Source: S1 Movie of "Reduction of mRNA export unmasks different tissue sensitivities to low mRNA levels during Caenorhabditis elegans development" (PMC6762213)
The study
The authors work on NXF-1, a conserved factor that helps carry mRNA out of the nucleus into the cytoplasm. Using a temperature-sensitive nxf-1 mutant, RNAi and fluorescent reporters, they ask what mRNA export does in different tissues during worm development.

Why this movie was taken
It is part of the basic description of where the NXF-1 protein is in living animals. A C. elegans embryo is filmed from the two-cell stage through early divisions. It carries a transgene making NXF-1 fused to 3xFLAG and eGFP, driven by the nxf-1 promoter; the strain described was made in the nxf-1(t2160ts) mutant, but the caption does not name the strain filmed. Two panels show the same embryo: left, a transmitted-light view (apparently DIC); right, GFP fluorescence in grey, where brighter means more NXF-1::GFP. Frame interval, temperature and scale are not stated, and no clock or scale bar is visible in the frames supplied. Some frames are repeated.

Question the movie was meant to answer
Where is NXF-1::GFP in the cells of the early embryo, and does its distribution change during the cell cycle?

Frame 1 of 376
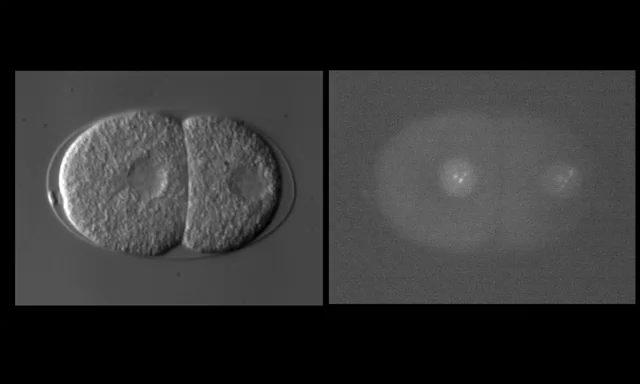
This is a two-cell *C. elegans* embryo inside its eggshell, the product of an asymmetric first division: a larger anterior cell, AB, which gives rise to somatic tissue, and a smaller posterior cell, P1, which carries the germline. NXF-1 normally binds processed mRNA in the nucleus and, by touching the FG-repeat proteins that line nuclear pores, carries it into the cytoplasm. Other work shows that embryos this young transcribe little and live mostly on mRNA and protein loaded by the mother, so the NXF-1::GFP here is probably maternal and may have little cargo yet. The movie tests where that pool resides, and what becomes of it when dividing cells dismantle the nuclear envelope and rebuild it.

Both cells have an intact nucleus, a smooth area that excludes yolk granules, central in AB and nearer the posterior end in P1, so neither has reached nuclear envelope breakdown. NXF-1::GFP is concentrated in both nuclei over a faint cytoplasmic haze, as expected for a shuttling protein held mostly inside. AB's nucleus looks brighter, though focal depth could contribute. Each nucleus also holds a few bright foci; these might be NXF-1 on chromatin or in a nuclear body such as a nucleolar precursor, which one frame cannot settle.

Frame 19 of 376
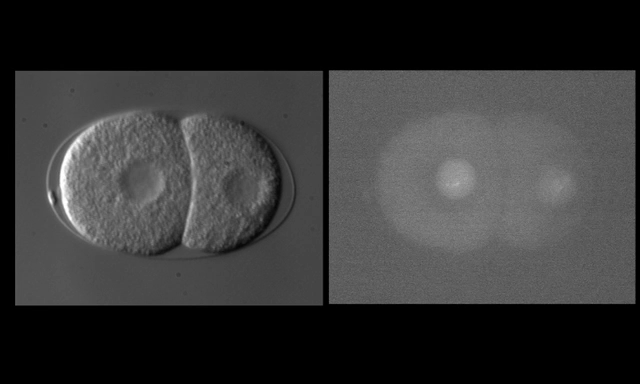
Both cells are still before nuclear envelope breakdown, and NXF-1::GFP stays concentrated in their nuclei. AB's nucleus has become a rounder, more sharply bounded disc among the yolk granules, filled with fairly even NXF-1::GFP, which suggests that much of the pool is free in the nucleoplasm and held by an intact envelope. The whole field, including outside the embryo, has also brightened, so this is not evidence of new protein or export.

AB's bright foci shift, persist as a pair, then weaken late. They could be dispersing as mitosis approaches, as nucleolar material does in many cells, but nuclear rotation or focus could also hide them.

P1's nucleus creeps away from the posterior cortex toward the cell centre. In other embryos, dynein pulls the nucleus and its centrosomes inward and rotates them to set up P1's lengthwise division; only the inward drift shows here. The AB–P1 boundary also bows further into P1, probably reflecting a changing balance of cortical tension between them.

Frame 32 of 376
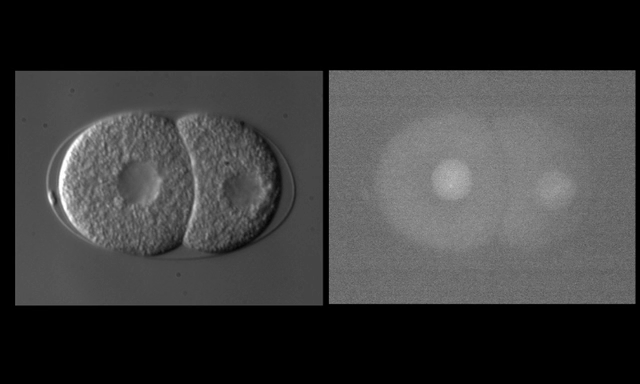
Both cells remain in interphase or early prophase: their envelopes are intact and NXF-1::GFP is still held in the nuclei, with no visible spill into the cytoplasm. An intact barrier with ongoing import, perhaps helped by binding to nuclear partners, would be enough to maintain this steady difference.

AB's paired foci give way to one compact spot that blurs into a faint streak and then reappears as a weak dot. This weakens the idea of steady dispersal: at least part of the change is probably a small body moving through the focal plane, although it may also be shrinking.

P1's nucleus now resembles AB's earlier state, a rounder, more even disc with its foci mostly lost. P1 may be passing through the same nuclear changes later, as expected because P1 normally divides after AB, but its nucleus has also come into better focus. Its inward drift has nearly stalled, and no rotation can be judged here.

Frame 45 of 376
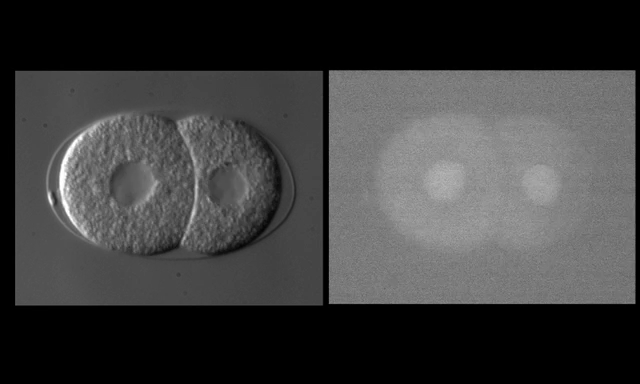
P1's nucleus moves inward again, so the stall I described was only a pause. It leaves the posterior side of the cell and approaches P1's middle in two unequal steps; the embryo is sampled only at each step, so no rhythm can be read. Dynein pulling on microtubules from the centrosomes probably drives this centration, as in other embryos; the centrosomes and any rotation are not resolved here. AB's nucleus shifts slightly anteriorly.

Both nuclei remain smooth and clearly bounded among the yolk granules, and NXF-1::GFP travels with them as a compact nuclear pool, so neither envelope has visibly broken down. At the last step AB's NXF-1::GFP falls from about 2.5 to 2.0 times its cytoplasm, and the excess over cytoplasm that had made AB's nucleus brighter than P1's disappears. P1 drops less, from about 2.7 to 2.3, while its disc sharpens. A focus change may contribute, since P1's nucleus sharpens in transmitted light as well. AB's nuclear outline is still well defined at that moment, however, so partial leakage from AB before mitosis is at least as likely as refocusing.

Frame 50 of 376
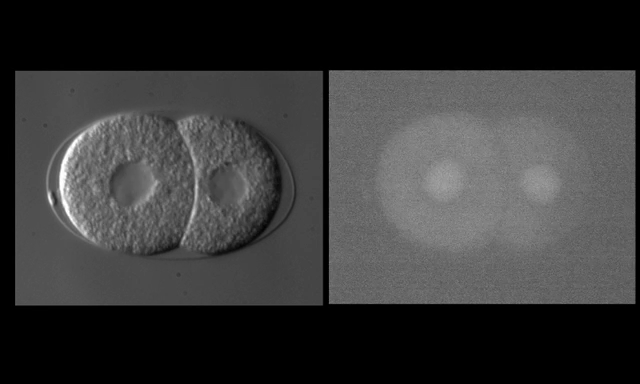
The embryo does not advance here: the transmitted-light picture is the same one repeated, and the fluorescence is a second exposure of the same moment. Both cells are therefore still before nuclear envelope breakdown, with yolk-free, clearly bounded nuclei, and the lack of movement says nothing about whether P1's inward drift has paused.

NXF-1::GFP stays concentrated in both nuclei. Everything looks dimmer, inside and outside the embryo, but that is display scaling rather than loss of protein: relative to its cytoplasm each nucleus is nearly unchanged, about 1.9 times in AB and 2.3 in P1. The second exposure confirms that AB's pool, which was clearly the stronger earlier, now stands no higher above its cytoplasm than P1's. That fits slight early leakage from AB, which normally enters mitosis before P1, although focus cannot be excluded. Most of the pool is still held in, so the barrier has not yet failed. True loss should bring AB's nuclear signal down to the cytoplasmic level while P1 still holds its own pool.

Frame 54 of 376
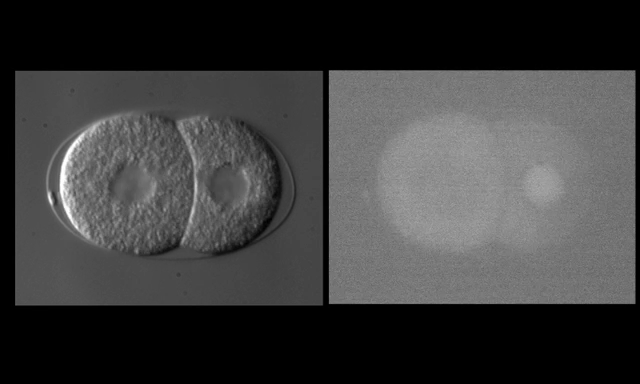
AB has now lost its nuclear barrier, as expected for the cell that enters mitosis first. Between two successive time points its NXF-1::GFP falls from nearly twice the cytoplasmic level to that level; the faint disc in between is only a blend of the two pictures. P1 keeps its bright nuclear pool throughout, so a field-wide imaging change cannot explain the loss, and AB's nuclear region stays in view in transmitted light. The loss points to pores or membranes becoming permeable and the protein mixing through the cell, rather than to gradual export or destruction. AB's cytoplasm was already brighter than P1's, and the gap widens from about 1.25 to 1.4 times, which fits this release.

No chromosome-shaped NXF-1::GFP remains, so most of the pool was probably soluble or only loosely bound to chromatin. AB's yolk-free area persists but its edge becomes softer and more irregular. In other *C. elegans* embryos, permeability is lost while the lamina and some pore proteins linger on remnant envelopes [PMC10355831], and the forming spindle also excludes yolk, so loss of the barrier need not mean the envelope has vanished.

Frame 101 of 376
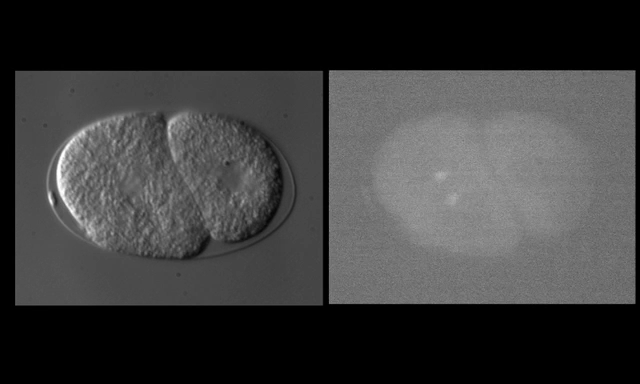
AB passes through mitosis and begins recovering NXF-1::GFP on or in its daughter nuclei, while P1 loses its own nuclear barrier. While AB's yolk-free area shrinks, no chromosome-like concentration of the protein is visible. Two compact spots then appear late, a short distance apart on an oblique, largely transverse axis, most likely the separating chromosome sets in late anaphase or telophase. Fresh binding to chromatin or import through rebuilding envelopes could explain this; their small size fits still-condensed chromatin. No furrow divides AB yet.

P1 keeps its nuclear pool until well after AB's is gone, then loses it in two steps, from about 2.2 times the cytoplasm to 1.5 and then to the cytoplasmic level. The half-dimmed stage suggests that its barrier becomes leaky before it fails completely. Its yolk-free area lingers, again showing that NXF-1 release precedes loss of the visible nuclear region.

A radial array of granules in AB marks a spindle aster. AB extends posteriorly along one flank and tilts its boundary with P1, probably as its spindle elongates and skews within the eggshell. In other embryos, this skew places ABp dorsally.

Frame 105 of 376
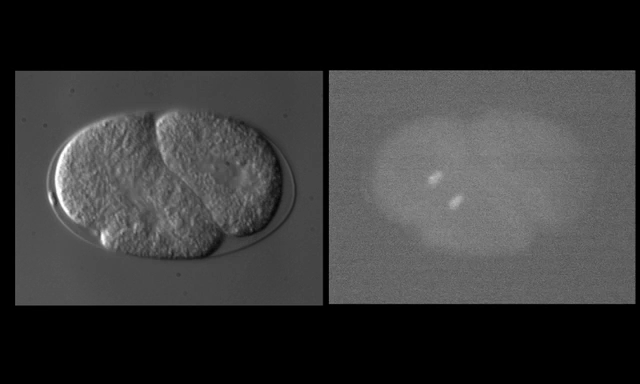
AB starts cytokinesis, and its separated chromosome sets regain more NXF-1::GFP. A furrow bites into AB's free flank, on the same side along which AB had stretched past P1 and level with the middle of the spindle; no matching ingrowth is seen opposite, where AB abuts P1. In other embryos, signals from the anaphase spindle activate RhoA and an actomyosin ring, which often closes from one side first. The furrow appears between two successive time points, so its speed cannot be read.

The two spots rise from about 1.6 to 2.4 times the cytoplasm around them, so this gain is real accumulation unless focus contributes. They move apart and become short bars lying across the spindle axis, the shape of chromosome plates in late anaphase or early telophase. NXF-1 is therefore probably bound to chromatin or imported into tight new envelopes; membrane is not resolved.

The spindle axis turns more oblique and AB slides further along P1, tilting their boundary, consistent with ABa forming anteriorly and ABp behind. P1 still shows no nuclear NXF-1::GFP and remains in mitosis.

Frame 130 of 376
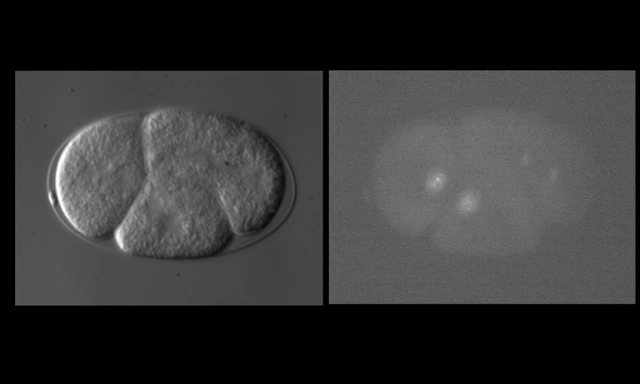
AB completes, or nearly completes, cytokinesis into ABa in front and ABp behind, while both daughters rebuild nuclei and reload NXF-1::GFP. The furrow sweeps inward early, and an oblique boundary soon separates the cells; final abscission cannot be resolved.

The NXF-1::GFP bars widen into rounder discs while staying bright as the background dims. Redistribution over decondensing chromatin should dilute the signal, so each nucleus is probably gaining protein by import through resealed envelopes. Small bright foci reappear within these young nuclei, clearest in ABa. NXF-1 may be gathering on uneven chromatin or in early nuclear bodies; ABp's softer appearance could be focus.

P1 follows the same sequence later: at the end, two faint NXF-1::GFP spots appear along an oblique, mainly lengthwise axis, probably its separated chromosome sets. That fits division into EMS and P2, though no P1 furrow is visible yet. P1 also presses forward against ABa as ABp settles along its other flank.

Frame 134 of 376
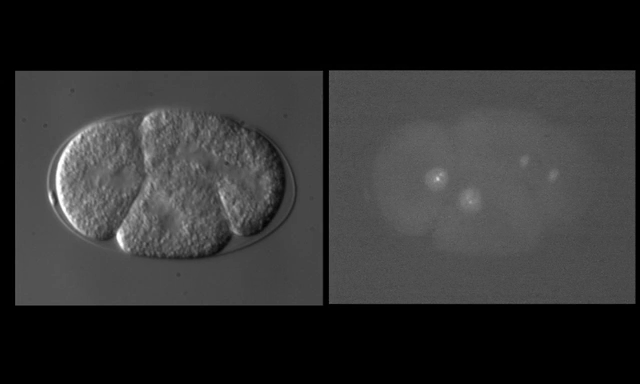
P1's separated chromosome sets carry NXF-1::GFP while ABa and ABp already hold it in round young nuclei, so the two lineages show successive stages of the same mitotic exit. P1's two spots go from absent to distinct within one sampling step; their apparent brightening comes from pictures being blended, so no rate of accumulation can be read. They stand at about twice the surrounding cytoplasm, remain far smaller than the AB daughters' nuclei and are slightly elongated across the line joining them, which fits compact late-anaphase or telophase chromatin. NXF-1 is probably binding that chromatin or entering newly forming envelopes. A sharp edge now runs in from the notch beside ABp and ends level with the midpoint between the two sets, probably the first ingression of P1's furrow from ABp's side; the opposite side shows no clear ingrowth.

ABa's nucleus now appears as an even disc with one strong focus and a weaker neighbour, and ABp's nucleus also shows a small focus. ABp's earlier softness was therefore at least partly focal. The foci recur in two exposures of this moment, suggesting discrete nuclear sites rather than noise, but their identity remains unknown; how long they keep their positions cannot be judged here.

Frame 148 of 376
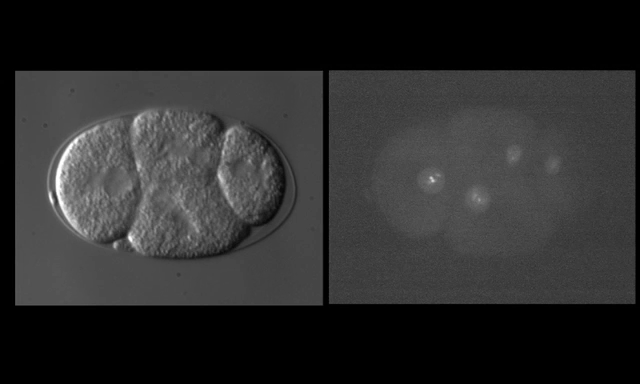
P1 divides into EMS, on the ventral side beside ABp, and the smaller posterior germline cell P2, giving the four-cell rhombus. A boundary crosses P1 between its two chromosome sets, but blended and repeated frames hide the furrow's speed. The unequal sizes fit P1's known polarity, in which PAR proteins displace the spindle.

The NXF-1::GFP spots move farther apart and widen into small discs, EMS's larger and brighter than P2's. As in the AB daughters, broadening without dimming points to import into rebuilding nuclei. P2's fainter pool could reflect slower recovery, less imported protein or focus.

ABa's nucleus now forms a distinct yolk-free disc, and its NXF-1::GFP resolves into an even pool with a bright pair of foci. ABp shows a similar pair, so paired foci recur in both sisters, as in AB before mitosis. That favours a regular nuclear structure, perhaps nucleolar precursors or chromosomal sites. ABp's body and nucleus shift posteriorly along P2's flank.

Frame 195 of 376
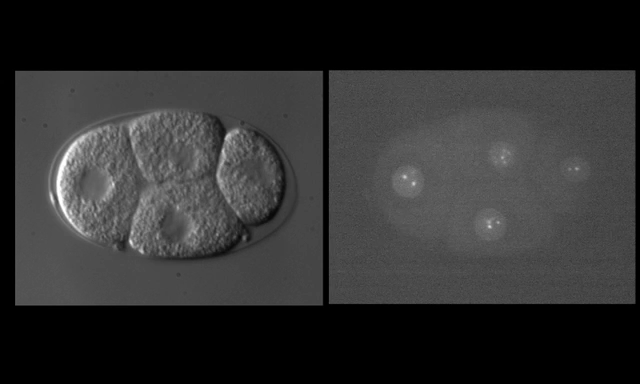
All four cells are now in interphase, with rebuilt nuclei that swell and keep taking in NXF-1::GFP. EMS's and P2's compact discs round up and enlarge, now repeating what ABa and ABp did earlier. A larger nuclear area without lasting dimming fits continued import, with better focus helping late. P2's nucleus remains the faintest, so its weakness was not just a brief delay.

The nuclei leave the division sites: ABa's moves anteriorly, P2's posteriorly and ABp's away from EMS. Dynein pulling on centrosomal microtubules probably centres them. The ABp–EMS contact sharpens into a continuous boundary spanning from ABa to P2.

Bright foci now occur in all four nuclei, but their visible number varies from one to several, so my "paired" pattern is not fixed. In other embryos mRNA transcription is repressed throughout the two-cell stage and then in P2 by PIE-1 [PMC11631511]. Foci in P2, and those seen earlier in AB and P1, are therefore unlikely to be explained only by mRNA synthesis. True nucleoli first appear at about the six- to eight-cell stage, although nucleolar proteins already form small nuclear dots before that [PMC3388055]. A preprint reports RNA polymerase II and III foci, two of them prominent, at the 5S rDNA–SL1 gene cluster in embryos [PMC12803116]. Either kind of site could recruit NXF-1; the movie cannot tell them apart.

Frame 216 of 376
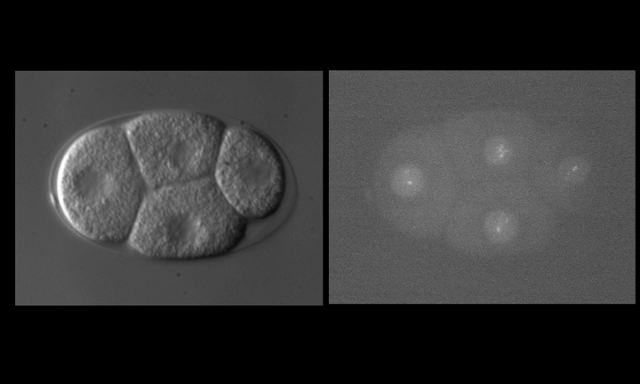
All four cells stay in interphase or early prophase, and their nuclear barriers still hold. The ABa and ABp nuclei are now large, rounded discs with a fairly even NXF-1::GFP pool, and each moves toward one dominant focus. ABa's second focus blurs, partly returns with another faint spot, then fades; ABp's neighbouring focus also weakens. AB looked like this before its mitosis, so both daughters may be approaching mitosis together, with nuclear bodies shrinking, though movement through focus explains at least the brief reappearance.

EMS keeps a cluster of several foci that changes arrangement, and P2 keeps small foci in its fainter pool. That difference fits the later P1 lineage, or differently organised nuclei. Cytoplasmic signal rises with the background outside the embryo, so it is not evidence of leakage.

ABp's nucleus drifts posteriorly, probably still being centred by microtubules. The ABp–EMS contact straightens and tilts, suggesting that adhesion and cortical tension are settling the four-cell packing.

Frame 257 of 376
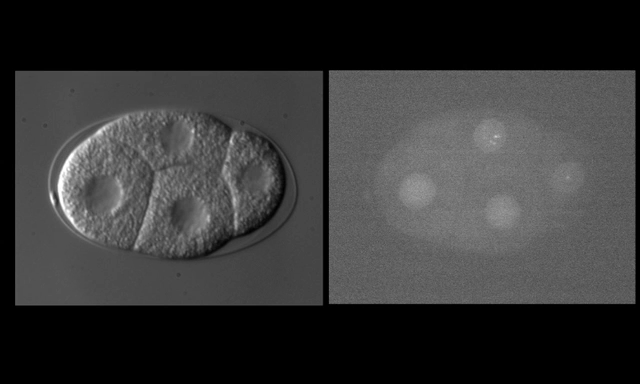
ABa and ABp appear to be moving into prophase together, ahead of EMS and P2, with their nuclear barriers still intact. ABa's remaining focus fades first and ABp's soon after, leaving even discs of NXF-1::GFP that stay well above the cytoplasm. EMS keeps several rearranging foci, and P2 keeps a weak one that nearly disappears and returns. The near-synchronous loss in both sisters, repeating AB's late interphase, makes dissolving nuclear bodies or release from chromatin more likely than chance focus drift. Cell-cycle kinases could drive such disassembly, as they do for nucleoli elsewhere. The released protein is probably still trapped inside the envelope, because the cytoplasmic haze rises along with the background outside the embryo.

The cells also repack: EMS extends anteriorly along ABa's flank while its nucleus moves outward, ABp and its nucleus move inward, and ABp's contact with P2 lengthens into the former notch. Cortical tension and adhesion within the shell could cause this, though the embryo may also be rolling slightly.

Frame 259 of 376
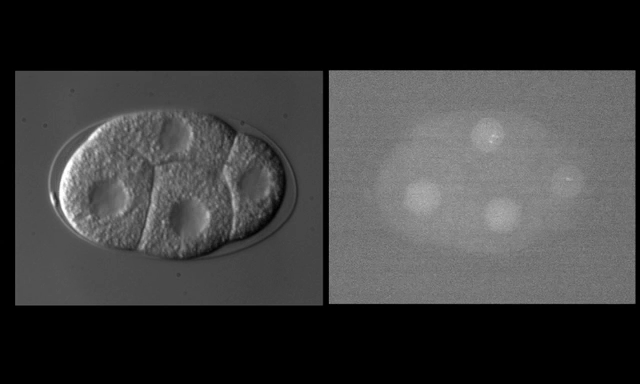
ABa and ABp still hold most of their NXF-1::GFP as even discs, about twice the cytoplasmic level or more, with no clear focus returning. Their continued absence fits the prophase interpretation, though only one new time point is added. Measured against their own cytoplasm, ABa's pool falls by roughly a quarter and ABp's by less, while EMS's barely changes. A general change in brightness would not single out these two, so their barriers may be starting to leak; a focus shift remains possible. EMS keeps its bright cluster of foci and P2 a small one, consistent with the P1 lineage being at an earlier stage.

The nuclei also move: ABa's shifts posteriorly and toward ABp's side, visible in both panels, while the other nuclei move less. ABa's boundary with ABp also moves slightly posteriorly at its outer end. Microtubule forces on ABa's centrosomes may be repositioning the nucleus before division, but cell repacking or a slight roll of the embryo could contribute. No spindle is resolved, so the shift alone does not show entry into mitosis.

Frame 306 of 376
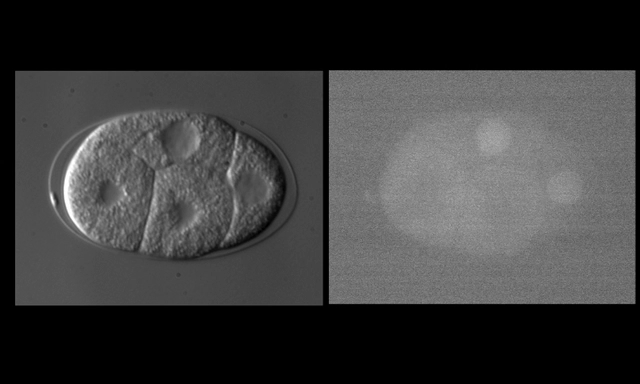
ABa and ABp enter mitosis nearly together: ABa's nuclear barrier fails first, its NXF-1::GFP falling to a faint haze while ABp still holds a dimmer disc, and ABp's pool is lost soon after. EMS and P2 keep theirs, so this is not a field-wide imaging change. The embryo's cytoplasm also stands out more from the outside background, consistent with protein released into ABa and ABp rather than destroyed. As in AB, no NXF-1::GFP remains in chromosome-like shapes, and the yolk-free areas outlast the barrier, then shrink and become irregular, probably as remnant nuclear space gives way to spindles, which are not resolved.

EMS's cluster of foci dwindles and disappears, leaving an even disc, and P2's focus goes too. Foci have now faded before barrier loss in AB, ABa and ABp, so EMS and P2 are probably approaching mitosis, with loss of foci a regular early step. EMS's pointed anterior contact with ABa also sharpens as its nucleus shifts slightly posteriorly.

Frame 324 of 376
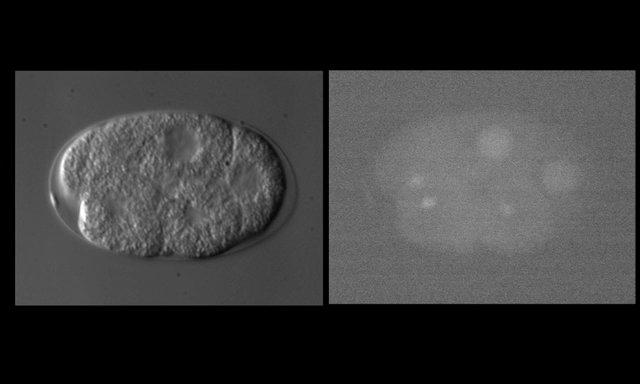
ABa and ABp leave mitosis while EMS and P2 still hold their nuclear barriers, so the AB daughters again lead. NXF-1::GFP stays at cytoplasmic level in both until, in one step, it reappears as two small bright spots in ABa and one fainter spot in ABp. As in AB and P1, this early recovery is compact, fitting binding to late-anaphase or telophase chromatin, or import into tight new envelopes.

ABa is also dividing: its free anterior surface folds into a deep notch between the two spots, probably where an actomyosin furrow is closing. ABp's single spot fits a spindle running largely through the imaging depth, leaving its other chromosome set out of focus. In other embryos both AB daughters divide roughly left–right, with a skew that sets body handedness. ABp's weaker signal could be focus or its later barrier loss.

EMS and P2 keep even discs without clear foci. EMS dims slightly and P2's edge softens, but focus also changes, so leakage is unproven.

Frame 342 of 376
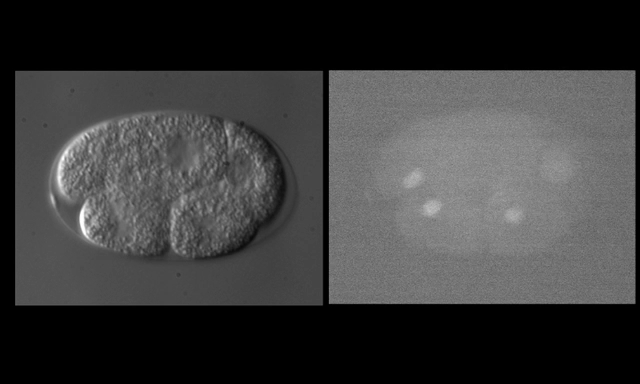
EMS now loses its nuclear barrier while P2 keeps its pool, extending the order to AB daughters, EMS, then P2. EMS's NXF-1::GFP drops in one step to a faint disc, then merges with the cytoplasm, while its yolk-free nucleus persists in transmitted light with a softer edge. The loss is therefore not explained by focus. EMS's foci had disappeared beforehand, so fading of foci again precedes release. P2's disc is weak but still distinct.

ABa's two chromosome sets move apart and regain NXF-1::GFP, widening from spots into short bars, then small discs without dimming, consistent with import into rebuilding nuclei. The notch between them reshapes into rounded lobes, so cytokinesis is progressing, though full separation is not resolved.

ABp's visible set also enlarges and brightens, showing that recovery was delayed rather than failing. Its sister set is still not clearly seen, as expected if the spindle runs through the depth. ABp rounds up against ABa, probably through cortical tension during division.

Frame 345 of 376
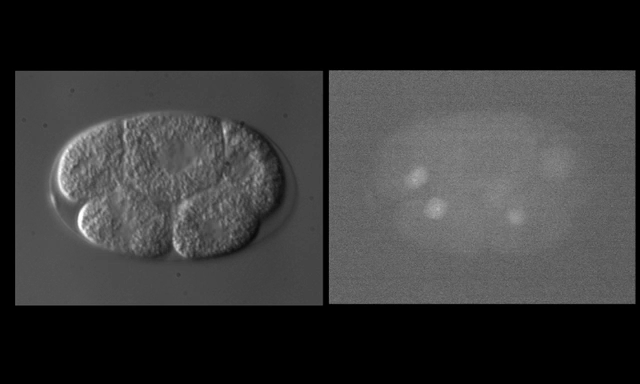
ABa's two daughters are rebuilding nuclei: their elongated NXF-1::GFP discs become rounder and slightly larger and gain more signal relative to the cytoplasm. This fits decondensing chromatin with continuing import. Each gains small bright foci inside, as the young AB daughter nuclei did, so foci probably re-form early after mitosis. The focal plane shifts at the same step, which may help reveal them.

A faint, broad NXF-1::GFP patch rises above the cytoplasm beside ABp's contact with EMS, while ABp's visible disc holds steady. The patch is probably ABp's other chromosome set, still out of focus on a spindle tilted through the depth. It lies off EMS's yolk-free area, making remnant EMS nuclear protein less likely.

EMS shows no nuclear NXF-1::GFP, but its yolk-free area persists and looks broader, perhaps as its spindle forms. P2 keeps a weak disc and has not clearly lost its barrier. The sharper straight boundary between EMS and the adjacent ABa daughter is probably an existing contact coming into focus, not a new EMS furrow.

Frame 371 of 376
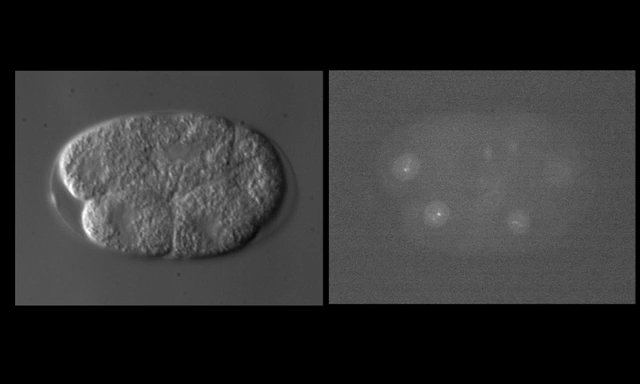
EMS reaches late anaphase or telophase while P2 still has a weak nuclear disc, so EMS is clearly ahead of its germline sister. EMS's yolk-free area lengthens along the embryo's long axis, as expected of a spindle, and two faint NXF-1::GFP spots appear late inside it after a stretch at cytoplasmic level. They lie on that same axis, as expected for separating MS (anterior) and E (posterior) chromosomes; in other embryos, signals from P2 turn EMS's spindle onto it [PMC11030239]. No EMS furrow is visible yet. P2's disc looks dimmer only because the display darkens: it stays nearly twice as bright as its cytoplasm, so its barrier still holds.

ABa's daughters enter interphase: their nuclei swell into round, yolk-free discs and retain NXF-1::GFP, consistent with continued import. Each now shows a dominant bright focus, and one nucleus moves anteriorly, away from the division site. ABp's visible daughter nucleus also enlarges and gains internal structure; the broad patch beside it persists, supporting an out-of-focus sister.

The notches between ABa's lobes and between ABp and P2 become shallower, probably as dividing cells relax from rounding and adhesion flattens their contacts.

